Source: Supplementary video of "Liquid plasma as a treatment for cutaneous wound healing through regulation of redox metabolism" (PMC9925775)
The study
The authors make liquid plasma (LP) by passing gas from a microwave plasma torch into water, then test what it does to cultured human skin cells and to skin wounds in rats.

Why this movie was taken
It appears to be the time-lapse version of the scratch-wound assay. A near-confluent cell layer is scraped with a pipette tip to leave a cell-free strip, then filmed. Two panels side by side, labelled in the frames: left, Control; right, LP. The cells are most likely HaCaT, an immortalised human keratinocyte line; the caption does not say. LP was diluted in culture medium; the dilution used here is not stated (1/4 was used for most experiments). The control is probably medium without LP. The images look like label-free transmitted light, in grey, with no fluorescent marker. The text describes time-lapse imaging for 24 h; the frame interval is not given and no clock is printed. Scale bar 500 µm in each panel.

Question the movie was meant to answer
How do the cells bordering the scratch behave over time with and without LP, and does the cell-free strip change differently in the two panels?

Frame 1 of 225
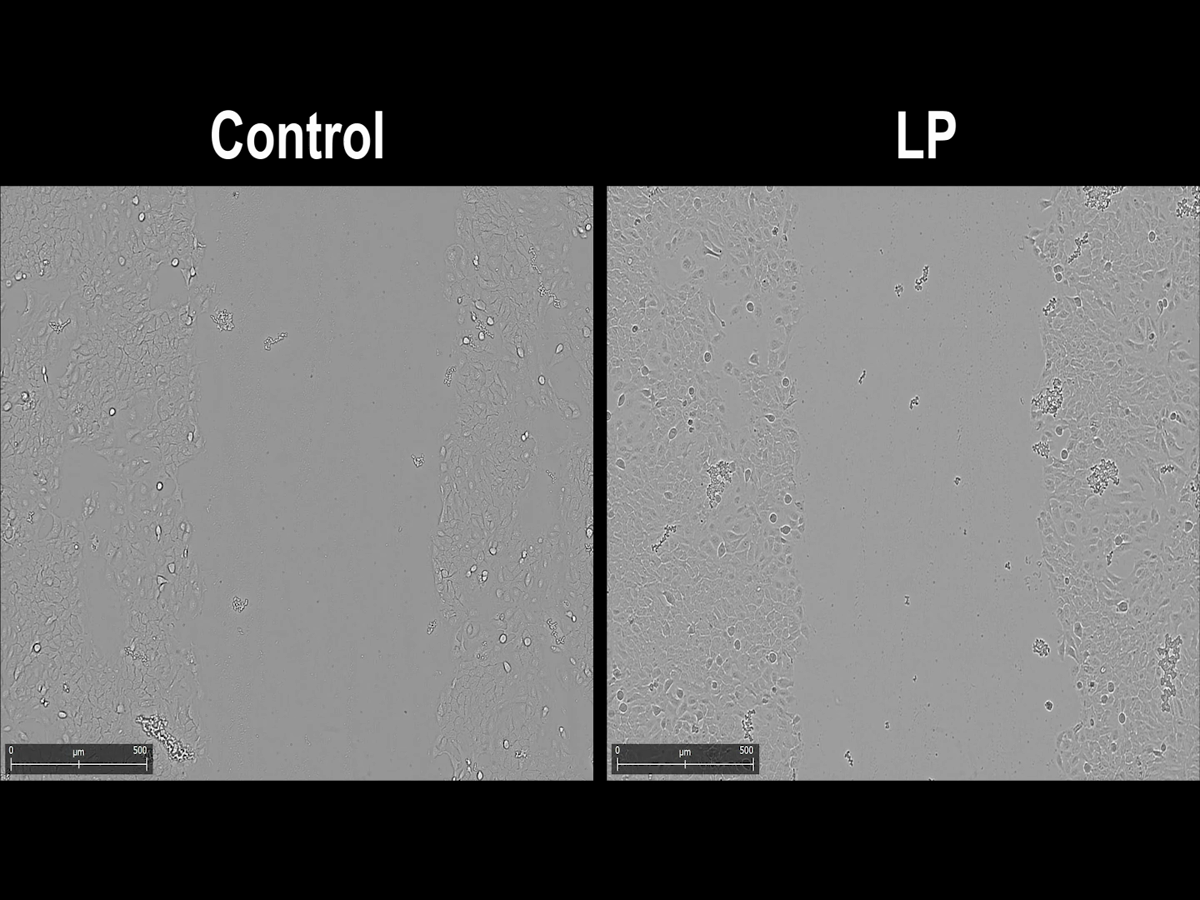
These cells, probably HaCaT keratinocytes, form an adherent epithelial sheet, joined to their neighbours by cadherin junctions and to the dish by integrins. In such sheets, scraping removes neighbours and exposes free substrate. Border cells then usually extend Rac- and Arp2/3-driven lamellipodia, and followers are drawn along through their junctions, while proliferation adds cells more slowly. The experiment asks whether LP alters this response. LP likely carries long-lived reactive oxygen and nitrogen species, which can act as migration signals at low dose but damage cells at high dose.

At this moment both sheets are freshly wounded and have not obviously begun to close. The cell-free strips are equally wide, about 0.88 mm on average, so the two conditions start with a similar distance to cover. Border cells show no broad, consistent fan of protrusions into the strip, though finer lamellae could be missed at this magnification. Both sheets also have bare patches behind their margins, roughly twice as much area in the control as in LP, so the control has more internal space to fill. Scattered rounded cells in both may be dividing, dying or poorly attached, and granular clumps are probably scraping debris. Focus differs between panels, so apparent cell sharpness is not an LP effect.

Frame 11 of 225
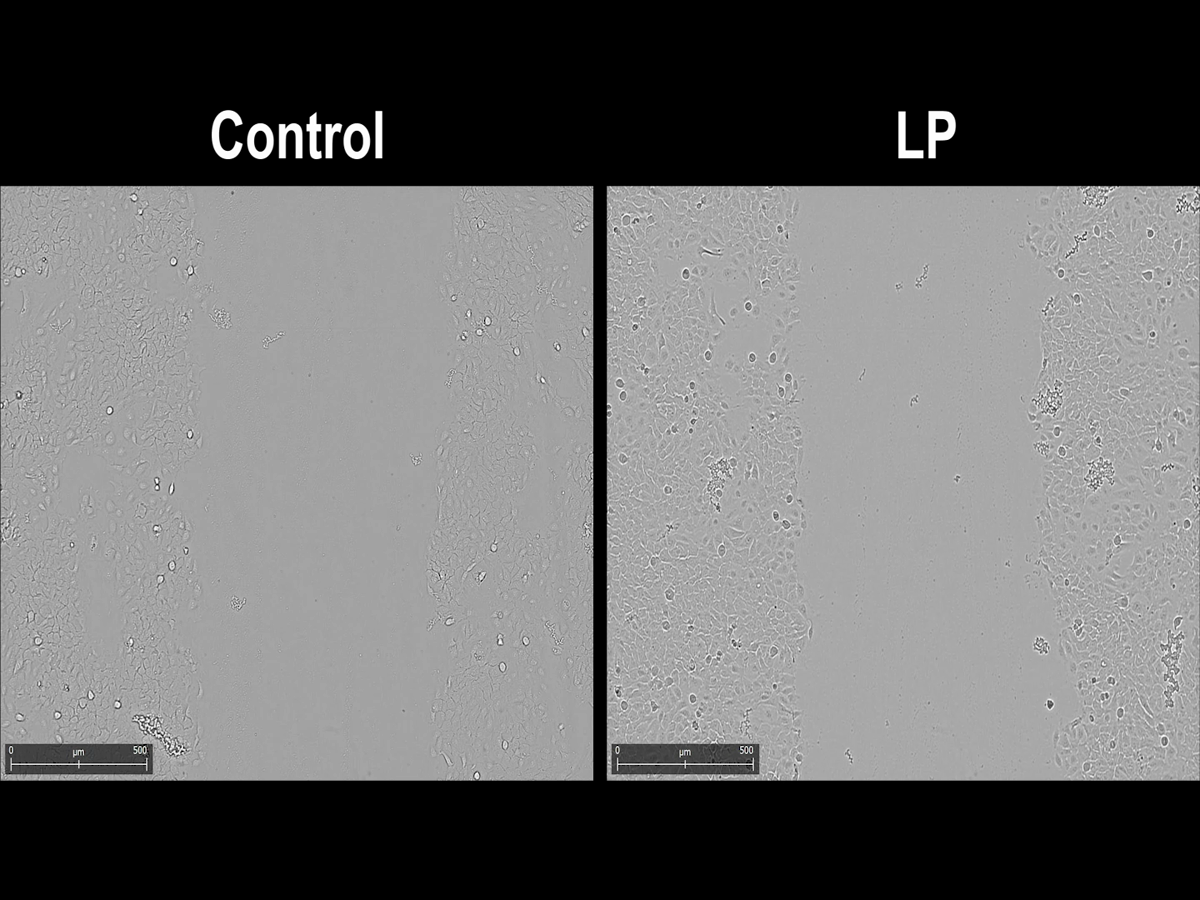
Border cells in both sheets have not yet made a measurable advance onto the exposed substrate. Both strips stay about 0.88 mm wide. The margins appear to shift by up to 10 µm in places, but the debris in the strip and the sheets on both sides shift together by the same amount, so this is a small displacement of the field and not cell movement. Neither condition leads.

This pause fits the lag known from other scratched epithelia, in which border cells rebuild adhesions and polarise before the sheet pulls forward together. Here that is inference, as individual lamellipodia are not resolved. Cells stay in contact with most neighbours, with no scattering into the strip.

The bare patches persist in both sheets. Rounded cells change position and number in both panels, consistent with division, detachment or respreading. The LP sheet remains attached, arguing against rapid, widespread toxicity.

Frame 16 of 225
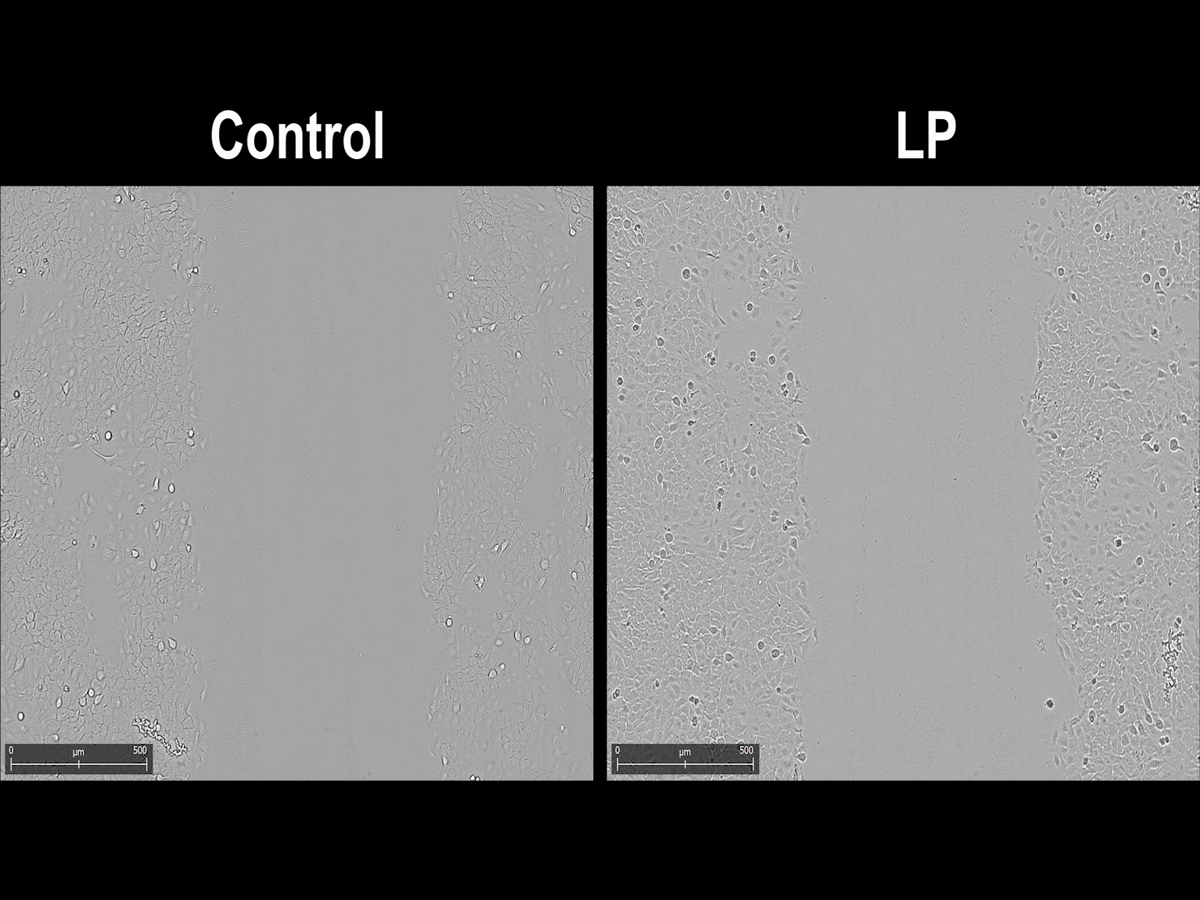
Both sheets are still in the early, slow phase of closure, with border cells edging onto bare substrate while keeping contact with their followers. The first real gains are small, averaging about 4 µm per margin in the control and 7 µm in LP, less than a cell width, and a few LP border cells protrude slightly further. This fits early polarisation and crawling, probably Rac-driven, but the gain is too small and uneven to show an LP effect. The change also arrives in one step between still images, so speed cannot be read from it.

The clearest change is the loss of granular clumps from the strips and their shrinkage over the LP margin, while the sheets beneath stay attached. The larger LP clumps dwindle in place to small remnants, as if shedding grains. They were probably loosely held scraping debris, washed away or breaking up, not migrating cells.

Rounded cells have rearranged in both sheets, consistent with division, respreading or detachment. Neither sheet shows widespread detachment.

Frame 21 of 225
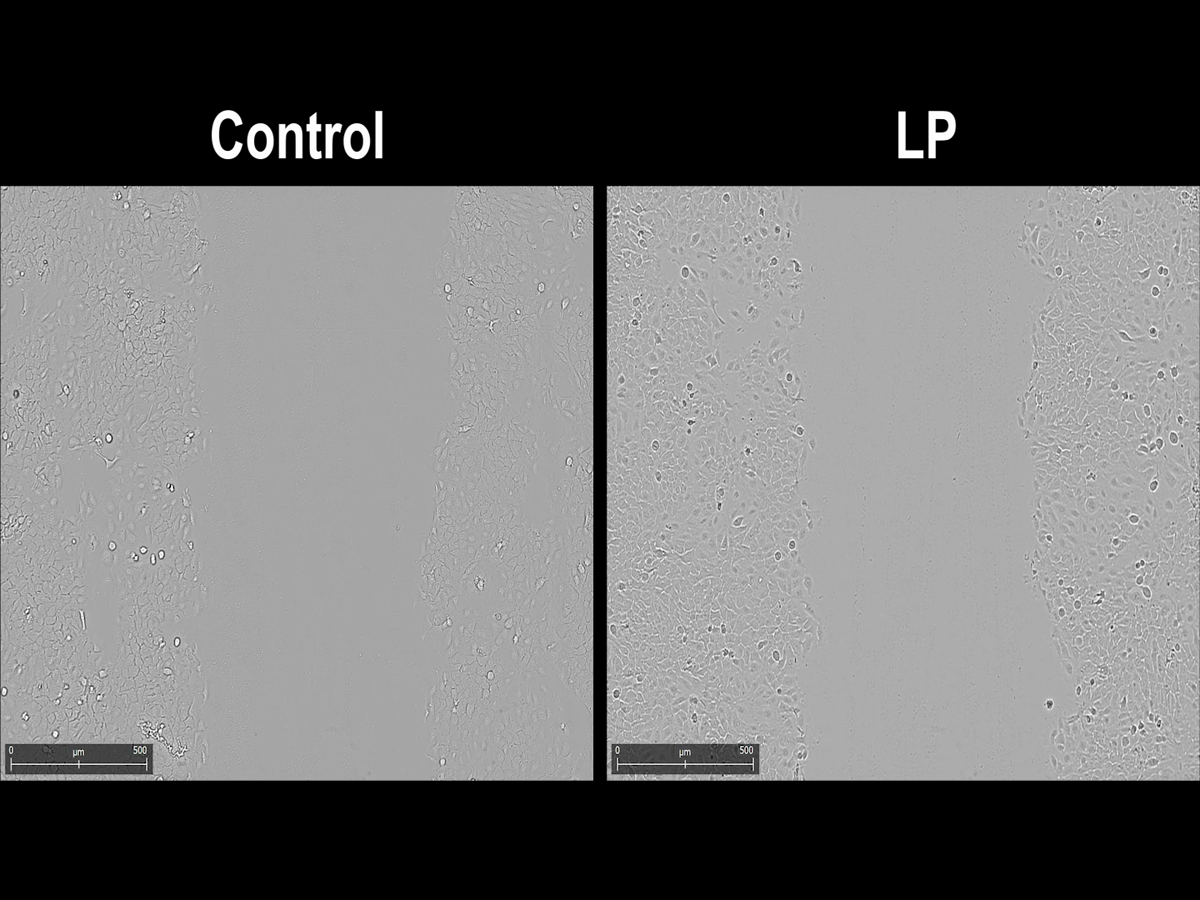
Both sheets are still in the slow opening phase, with border cells creeping onto the bare substrate while their followers stay packed behind them. The fronts gain less than a cell width, averaging roughly 10 µm per margin, slightly more where the LP sheet bulges into the strip on one side, but neither condition has a consistent lead. Polarisation and adhesion building are probably still limiting the advance.

Behind one control margin, several rounded cells now sit in a loose row, two of them close together. This would fit mitotic rounding and a recent division, but no cell can be followed through it, and loosely attached or dying cells look similar. The nearby bare patch persists, so the control sheet has free space to fill behind its front too.

The LP sheet sheds more of its granular clumps, leaving attached cells beneath, so these were probably loose debris. Its own sparse patch behind one margin also remains partly open.

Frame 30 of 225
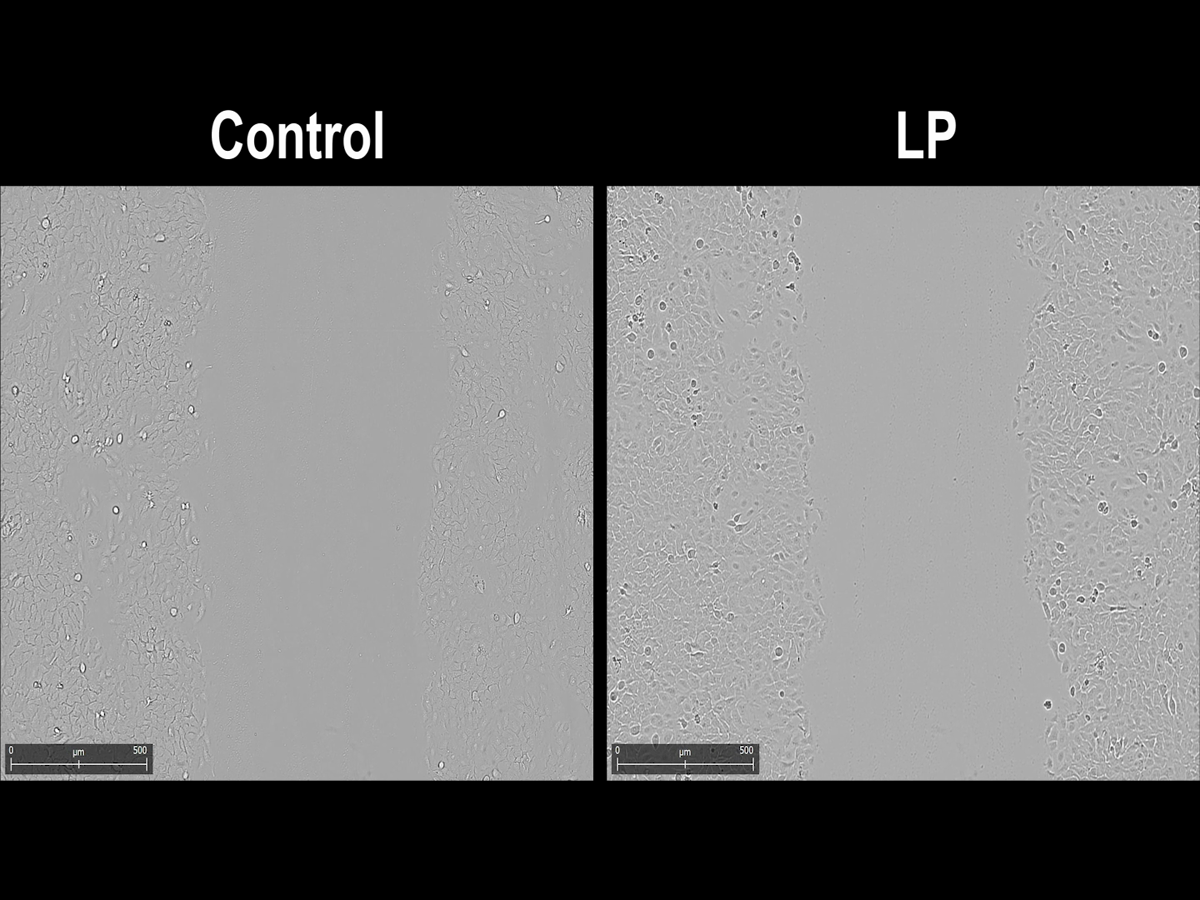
Both sheets advance as cohesive layers, with border cells staying in contact with the cells behind them, and LP opens a first small lead. Its margins gain about 17 µm on average, nearly everywhere along the front, while the control gains about 5 µm and some stretches do not move. LP is now about 40 µm narrower than control, less than the unevenness of the edges, so it is too early to credit LP. Both strips remain wide open.

Cells divide in LP. Just behind one margin, two rounded cells that each carried a dark bar across the middle, as expected of a metaphase plate, become two close pairs by the next image. The daughters then flatten back into the sheet. Division is therefore not blocked, and this sequence shows that some rounded cells are mitotic and rejoin the layer. At the control margin, a rounded cell likewise splits into a pair.

The control's row of rounded cells has mostly dispersed, by respreading or moving. The control's remaining granular clump beside its margin has also gone, leaving attached cells.

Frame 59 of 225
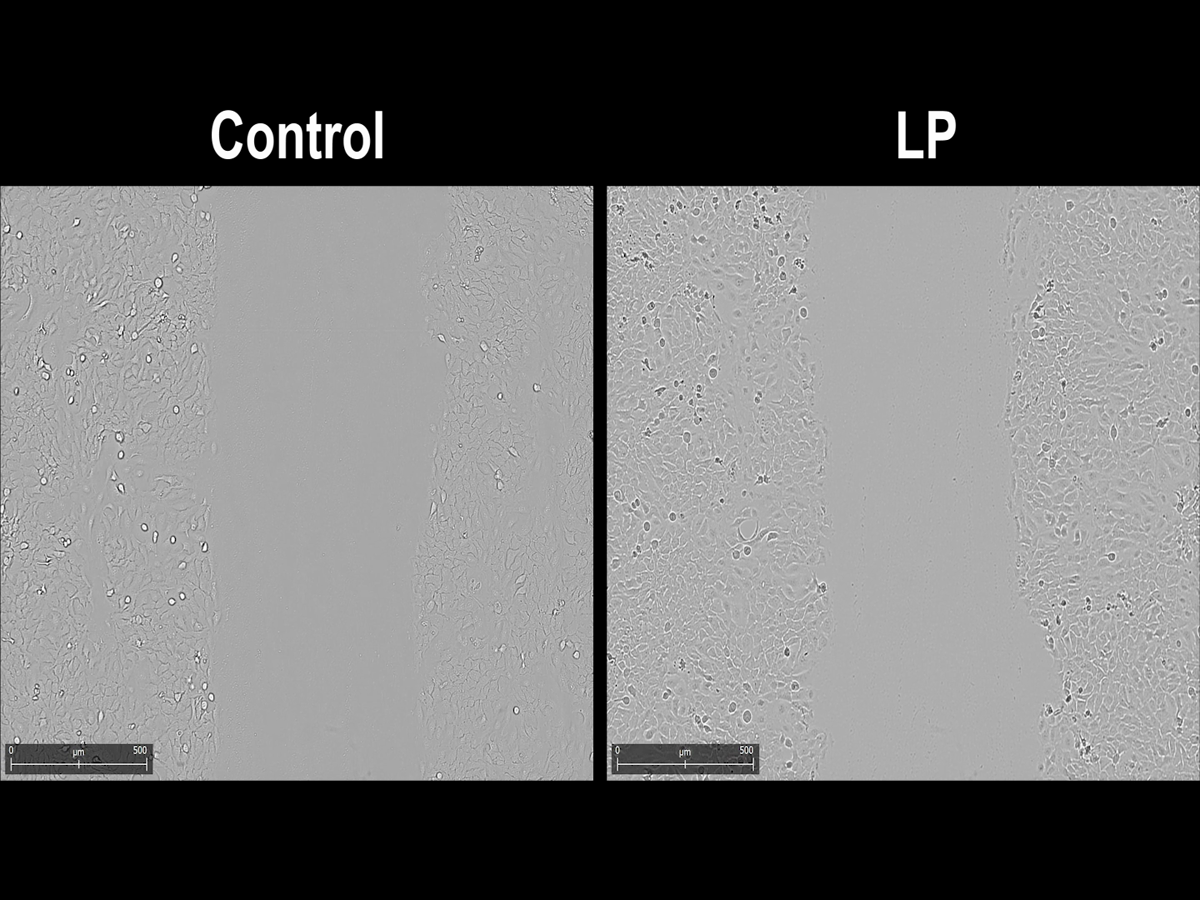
Both sheets are now advancing steadily, and the LP sheet is slightly ahead. Its margins gain about 37 µm on average, against about 27 µm for the control, where one margin barely moves along several stretches. The gap is now about 0.73 mm in LP and 0.79 mm in control. Most of that difference was present at the start of this interval or grew early in it, and the lead then holds level, so it remains provisional. Border cells on the upper LP margin lie flat and spread, with followers still attached, which fits lamellipodial crawling with traction passed back through junctions. LP oxidants may be boosting migration signalling, but these images cannot test that.

Just behind this LP front, a cluster of rounded, lobed bodies builds up and persists. It probably includes blebbing or extruded cells, while a smooth pair beside it looks like a division; the neighbouring front keeps advancing.

Control cells become rounded in greater numbers behind one margin, some in pairs, consistent with ongoing division. Elongated cells reach into the bare patches, which lose most of their area here, so some control movement goes into filling internal space. The smaller LP patches nearly close.

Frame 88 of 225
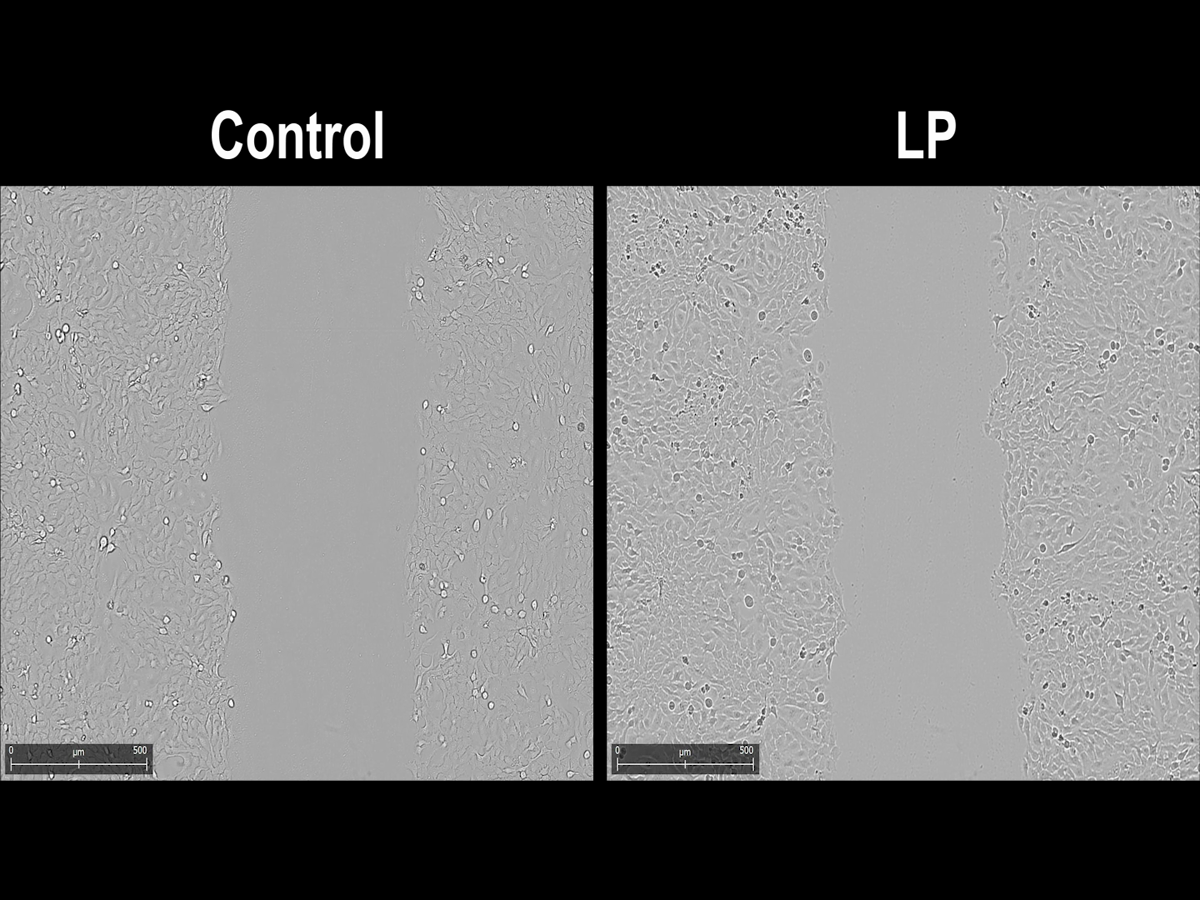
Both sheets keep closing by steady collective crawling, and the control is now keeping pace. Its margins gain about 50 µm on average, narrowing the gap to about 0.69 mm. The LP margins gain about 53 µm, leaving roughly 0.63 mm. LP therefore remains ahead, but its lead does not clearly widen, which weakens the idea of a constant speed advantage. The control's bare patches close over the same interval.

The recessed lower stretch of one LP front advances most, by about 100 µm. The front also becomes scalloped, with pointed cells at several tips and followers still attached behind. These may be leader cells pulling neighbours through their junctions, although some control border cells project too.

Behind the upper LP margin, the smooth rounded pair separates and blends back into the sheet, as daughters of a division would. The dark lobed clumps beside it persist while the front advances, so they are more likely dying or extruded cells and are not a barrier. Deep in the control sheet, a large rounded cell is joined by a second of equal size as a neighbour rounds up; one of the two then pinches into a smaller pair. Division may supply cells, but crawling best explains the fronts' movement.

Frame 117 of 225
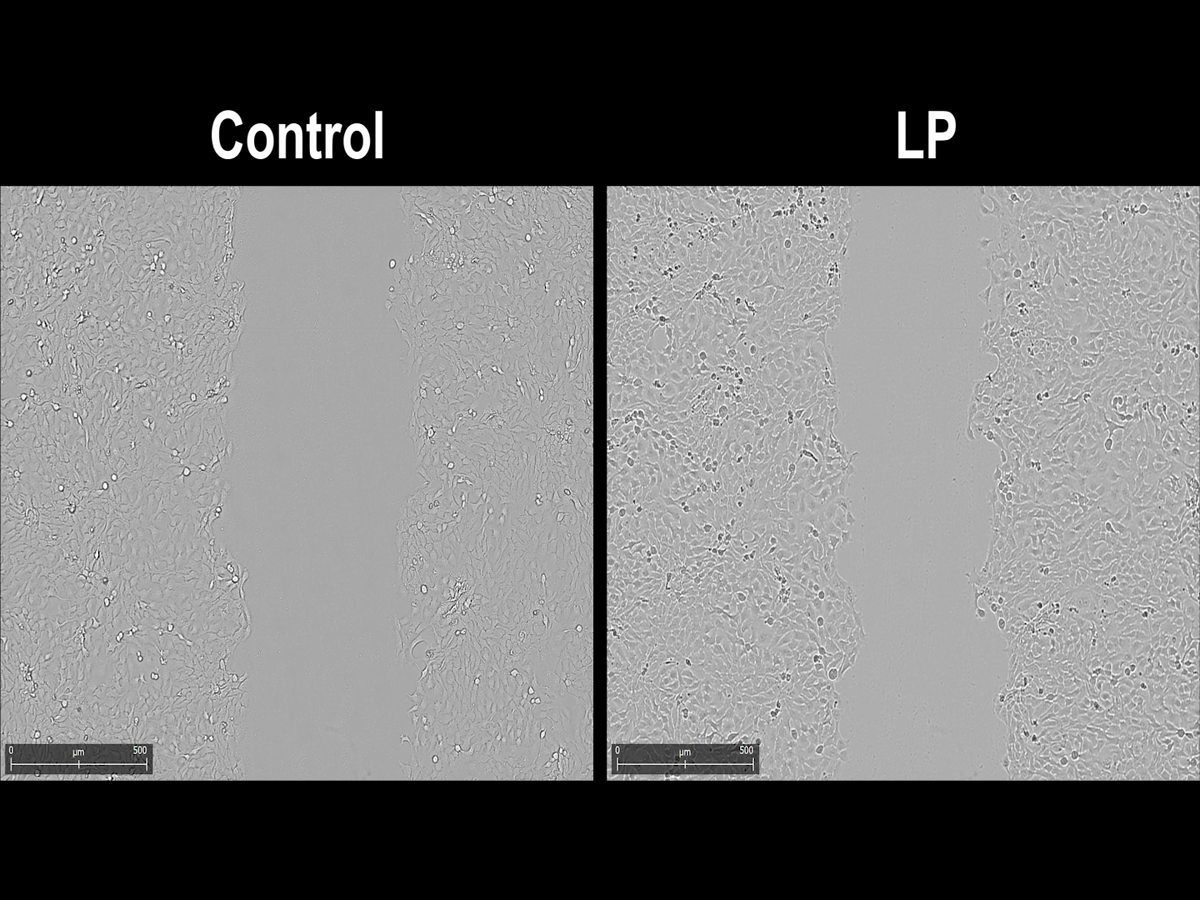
Both sheets keep closing by collective crawling, and LP now pulls further ahead. Its margins gain about 54 µm on average, leaving a gap of about 0.45-0.58 mm. The control gains about 38 µm per margin, leaving about 0.53-0.68 mm, and the lead grows from about 70 to 100 µm. Much of the control's shortfall is local: the lower part of one front gains only 10-15 µm while its upper part gains about 70 µm. Just behind that stalled stretch, the cells around a sparse gap draw together into a dense clump. Their inward pull may hold back the nearby border cells, but low local density could do the same.

Within the LP sheet, dark rounded cells and lobed clusters become more numerous well behind the front. Some may be dividing, but the persistent, irregular clusters fit blebbing or extruded cells better. A small opening also appears there around a large rounded cell, which then disappears and leaves the opening empty; the cell may have detached, or its neighbours may have pulled away under tension. Cell loss may therefore accompany LP's advance, although similar loss in the control would look different at its focus. The surrounding LP sheet stays attached, so this is not general failure of adhesion.

